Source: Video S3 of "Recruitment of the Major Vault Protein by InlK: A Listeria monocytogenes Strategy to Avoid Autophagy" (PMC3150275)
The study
The authors examine InlK, a surface protein of the intracellular bacterium Listeria monocytogenes, and the host Major Vault Protein (MVP), the main component of cytoplasmic vault particles. They ask whether either has any bearing on autophagy, a cell defence that can enclose bacteria in membrane.

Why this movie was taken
It is one of two live recordings following MVP and an autophagy marker together. Human Jeg3 placental choriocarcinoma cells were transfected with MVP-tomato (red) and GFP-LC3 (green; LC3 marks autophagosomal membrane), then infected for 4 h with Listeria lacking their own inlK gene but over-expressing InlK from a plasmid. The bacteria carry no stated label of their own. Three panels, unlabelled: judging by matching shapes, left is GFP-LC3 in grey, middle is MVP-tomato in grey, right is the colour merge. Images are stated to be every 5 min for 2 h, but the file has only 17 frames, so the exact span is unsure. No clock or scale bar is visible.

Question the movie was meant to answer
How do the LC3 and MVP signals around the bacteria change over time, in shape and position relative to each other, and what happens to the bacteria?

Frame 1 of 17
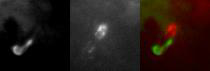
In this host cell, two systems meet Listeria that have presumably escaped their entry vacuole into the cytosol. The first is autophagy: diffuse LC3 is coupled to lipid on growing membranes, which can wrap a bacterium and later fuse with lysosomes, where it is degraded. Cytosolic Listeria are known to resist this partly by coating themselves with host proteins, as ActA does with actin machinery. The second is MVP, which normally sits in vault particles scattered through the cytoplasm. The bacteria here over-express InlK on their surface, so the experiment asks whether a bacterium carrying MVP also acquires LC3, and what becomes of it.

At the start, MVP and LC3 occupy neighbouring but largely separate sites. MVP is concentrated well above the cytoplasmic background in an uneven, oval shell with dimmer spots inside, as expected if it coats one bacterium or a tight pair; the bacteria are unlabelled, so this is inferred. LC3 there is near background. Just beside it, LC3 marks a rounded end with a bright rim joined to a straight arm, probably autophagic membrane around one or more bacteria, although a GFP-LC3 aggregate cannot be excluded. Only faint MVP patches lie along that structure, perhaps the remains of a coat or a sparse one. One frame cannot show which marker arrived first.

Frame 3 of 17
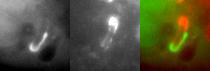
MVP and LC3 now look like complementary parts of one elongated, partly coated structure, rather than the two separate neighbouring sites I described at frame 1. MVP forms a dense cap at one end, open toward the LC3, with a limb running down to meet the tip of the LC3 arm. Fainter MVP now traces an outline alongside that arm and into the hollow of the hook. LC3 itself keeps its arm, but its rounded end reads as an open cup, so a sealed autophagosome is not shown. Probably a bacterium, or two end to end, carries MVP at one pole while autophagic membrane lines the opposite pole and one flank.

The bright MVP and LC3 signals still barely overlap, which would fit MVP covering surface that autophagy would otherwise recognise, though two frames cannot test that. MVP may be accumulating, but both backgrounds also brighten, so focus or exposure could contribute, and the diffuse LC3 rise is not evidence of induced autophagy.

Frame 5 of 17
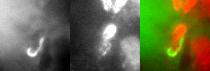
A second body, held inside the open hook of autophagic membrane, gains MVP on its surface. The faint outline beside the LC3 arm at frame 3 becomes a brighter, granular patchwork by frame 5, rising faster than the surrounding cytoplasm. InlK on that bacterium is probably binding more MVP, which can reach it because the hook is open. The two MVP bodies sit nearly in line, so two bacteria end to end now fit better than one bacterium with two poles.

The first body looks like a nearly closed oval by frame 5, but much of it was already at the display limit and contrast rises further, so its shell need not have closed.

The LC3 hook keeps its length and moves with the MVP bodies, so they are probably physically linked. It neither seals nor extends over the first body, its arm reaching only that body's lower flank. MVP therefore does not exclude LC3 altogether; the densest coat is what lacks it. The bright paired MVP bodies nearby, partly out of view before, also show no matching LC3 outline.

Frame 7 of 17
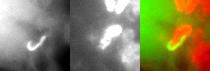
MVP keeps building up on the second body inside the LC3 cup, so existing autophagic membrane does not stop MVP from being recruited. Its signal gains on that of a neighbouring MVP-expressing cell, which makes a gain in brightness alone an unlikely explanation. InlK on that bacterium is probably gathering vaults or free MVP from the cytosol, which can still reach it because the cup is open. The coat now looks solid and bridged to the first body, with only a small mottled tip at the closed end of the cup, but both bodies are at the display limit, so gaps in the shells would be hidden.

The LC3 membrane keeps its hook shape and turns along with the MVP bodies, again suggesting physical linkage, but traces about a tenth shorter than at frame 5. It neither seals nor advances, and lines one flank and the end of the MVP-bearing body, with partial overlap along the arm. A bright coat can therefore sit directly against LC3. Stalled or retreating wrapping fits MVP blocking further recognition, but does not prove it.

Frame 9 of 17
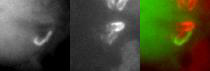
The MVP coat is a surface shell, densest around one end of the first bacterium and sparser on the second. At frame 9 the dense body resolves into a thick U-shaped rim with a dimmer interior, while the second shows only a faint, broken outline inside the LC3 cup. The neighbouring pair also becomes hollow, as expected for MVP bound around bacteria. Both backgrounds dim at the same step, so the apparent thinning is mostly lower exposure or display gain rather than sudden coat loss, and the solid look at frame 7 was saturation.

The second bacterium has nevertheless gained MVP since the start. Its signal is about 0.4 of the first bacterium's here, against about 0.2 at frames 1 and 2, when the first body was also largely within display range. A change in tilt could contribute, but continued recruitment by InlK is the simpler reading.

The LC3 membrane keeps its open hook around the sparsely coated body, its arm ending at the dense shell's flank, but it is now clearly shorter than at frame 5, by roughly a sixth, and still sharply focused. Dense MVP and LC3 are largely complementary, which fits MVP masking the surface while the membrane withdraws. Neither bacterium is visibly enclosed or broken down.

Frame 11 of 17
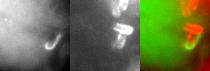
The first bacterium swings round on the end of the second, so that the pair goes from a shallow angle at frame 9 to a steep one, about 75°, by frame 11. The second bacterium and its LC3 hook turn much less, and the other way. The two stay joined, so they are probably held by touching coats or a shared attachment, and the end-to-end arrangement seen earlier was flexible rather than fixed.

MVP now outlines both long sides of the second bacterium while autophagic membrane stays around its outer end, with its arm leaning away from one flank toward the first bacterium. Two parallel MVP lines become distinct at frame 10 and brighten by frame 11, within the LC3 hook. The signal rises more than the nearby background, so recruitment by InlK from the open side is plausible, but sharper focus or gain could contribute. The dense coat on the first bacterium extends as two limbs with a gap at the end away from its rounded pole, so that pole may be sparsely coated.

The LC3 hook holds its length and neither closes nor spreads onto the first bacterium. Much of the displacement is shared with the neighbouring pair, so it is not evidence of bacterial motility. Neither bacterium visibly breaks down.

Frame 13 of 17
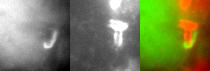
MVP now forms a more continuous coat along both flanks of the second bacterium, still inside the open LC3 hook. The broken lines of frame 11 become two nearly unbroken, beaded lines that converge toward the bacterium's outer end, in the sharp frame 12 before the general brightening of frame 13. Recruitment by InlK therefore probably continues, though a change in focal plane remains possible. The filled look of the first bacterium at frame 13 is probably saturation, because its two limbs were still distinct one frame earlier. The two bodies now stand almost at right angles, as a T, and remain joined.

The LC3 membrane neither lengthens nor closes, and its curled end is reduced to a short foot. It overlaps MVP around the outer end, while its arm stands off from the coated flank and reaches toward the first bacterium. Firm contact probably lies mainly at the sparsely coated end, consistent with MVP limiting autophagic recognition, or with an arrested membrane being held there. Both bacteria keep their outlines, with no visible breakdown.

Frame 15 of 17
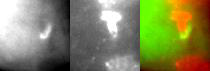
Autophagic membrane on the second bacterium draws in while MVP reaches nearly to that bacterium's outer end. The LC3 hook still has a clear arm and foot at frame 14, then is about a sixth shorter at frame 15 than at frame 13. The MVP-coated body beside it does not shorten, so tilt alone is a poor explanation, and retraction or local loss of LC3 is more likely. Softer focus and a brighter diffuse LC3 background at frame 15 also eat into the visible ends, so the size of this step is uncertain.

The two MVP flanks draw together at the outer end by frame 14, with only a faint seam between them. By frame 15 they read as one tapered body ending in a small mottled tip inside the LC3 cup. Recruitment by InlK may continue, but the MVP background also brightens, so saturation may account for the lost seam. The tip still looks like the sparsest part of the coat, and greater overlap there need not mean that the two proteins bind.

The membrane does not advance over densely coated surface, which fits MVP masking or simple arrest. The two bacteria stay joined as a T, and neither coated outline visibly breaks down.

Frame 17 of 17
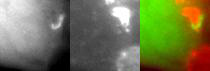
Autophagic membrane remains an open hook at the end of the recording, with no sign that it has sealed around either bacterium. LC3 blurs into a blunt V at frame 16, then sharpens at frame 17 into a thin, curved end with an arm. Even in this sharp frame it is still about a third shorter than at the start, so defocus does not explain the loss. The membrane, or the LC3 on it, has probably receded, although the second body also looks foreshortened here and some tilt is likely.

MVP still forms a dense mass over both bacteria, but saturation hides their separate shells. At the second bacterium's outer end, a bright MVP spot now stands apart from the main coat, with the LC3 curve running roughly between them. The coat's reach to this end is therefore less secure: the spot may be MVP outside the membrane, or a patch of coat on a sparsely covered pole.

The two bodies stay joined roughly as a T, with LC3 still held at the second, again suggesting attachment. Neither coated body visibly breaks down. This fits MVP limiting autophagic recognition, but bacterial survival and cause remain untested without a bacterial label or an uncoated comparison.

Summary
InlK on the bacterial surface is expected to gather host MVP, while LC3-bearing autophagic membrane can wrap cytosolic bacteria. Both markers meet here on two adjoining bodies, probably bacteria, starting about 4 h after infection. At the stated 5 min per frame, 17 frames span about 80 min; the companion recording has 24 frames, which fits 2 h at that interval, so this one is probably just shorter.

At frame 1, MVP covers one body, while LC3 marks a bright rounded end and arm beside it, with only faint MVP patches there. By frame 5 (about 20 min), LC3 is an open hook holding a second body with granular MVP. Frame 9 (about 40 min) shows MVP as a shell, the second body now carrying about 0.4 of the first's signal, against 0.2 at the start. Between frames 9 and 12 the first body swings until the pair forms a T. By frame 13 (about 60 min) MVP lines both flanks of the second body, and at frame 17 forms a dense mass.

The LC3 hook keeps its length to about frame 6, then shortens stepwise and ends about a third shorter than it began. The MVP bodies do not shrink with it through frame 14, so this is probably real loss or retraction, although tilt and focus affect the last frames.

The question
The movie answers partly. MVP expands over the body first associated with LC3, from faint patches (frame 1) to granular coat (frame 5), paired flanks (frame 13) and a dense mass (frame 17). LC3 opens from a rounded end into a hook, then shrinks, remaining beside or around the less coated end with some overlap. The sequence suggests MVP gradually replacing LC3. The gain in MVP holds when the two bodies are compared in the frames with little saturation; its later course cannot be measured because both saturate.

Neither coated body is visibly enclosed or broken down, which fits escape from autophagy. In the companion recording an LC3 cup at the pole of a coated bacterium comes away, and the coated rod lengthens by about a quarter, so it is probably growing; here LC3 stays attached. Survival is not shown, because the bacteria are unlabelled. One assembly without an uncoated comparison cannot show that MVP causes LC3 loss. In another strain, losing inlK did not change autophagy evasion and no MVP recruitment was seen (PMC4430529), so over-expression may matter.

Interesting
1. MVP coating is uneven: the second body's outer end stays patchy, and LC3 persists there (frames 5, 13, 17). InlK may be sparse at one pole, leaving a site that autophagy recognises. Moderate confidence in the pattern, low in the cause. Test by staining InlK, MVP and LC3 together with a label for newly made cell wall.

2. The LC3 membrane stays open and shortens by about a third while still following its bacterium. It could be a phagophore that stalled and was dismantled, or a remnant of a damaged LC3-marked vacuole. Moderate to good confidence in the shortening, low in its nature. Test with three-dimensional imaging, correlative electron microscopy, and markers such as WIPI2, galectin-3 and a lysosomal probe.

3. The two bodies pivot from roughly aligned (frame 5) to a T, most of it between frames 9 and 12, while staying joined. They may be recently divided daughters, or neighbours held by shared coat or membrane. Good confidence in the pivot, low in its cause. Test with labelled bacteria followed from before division, with and without MVP.

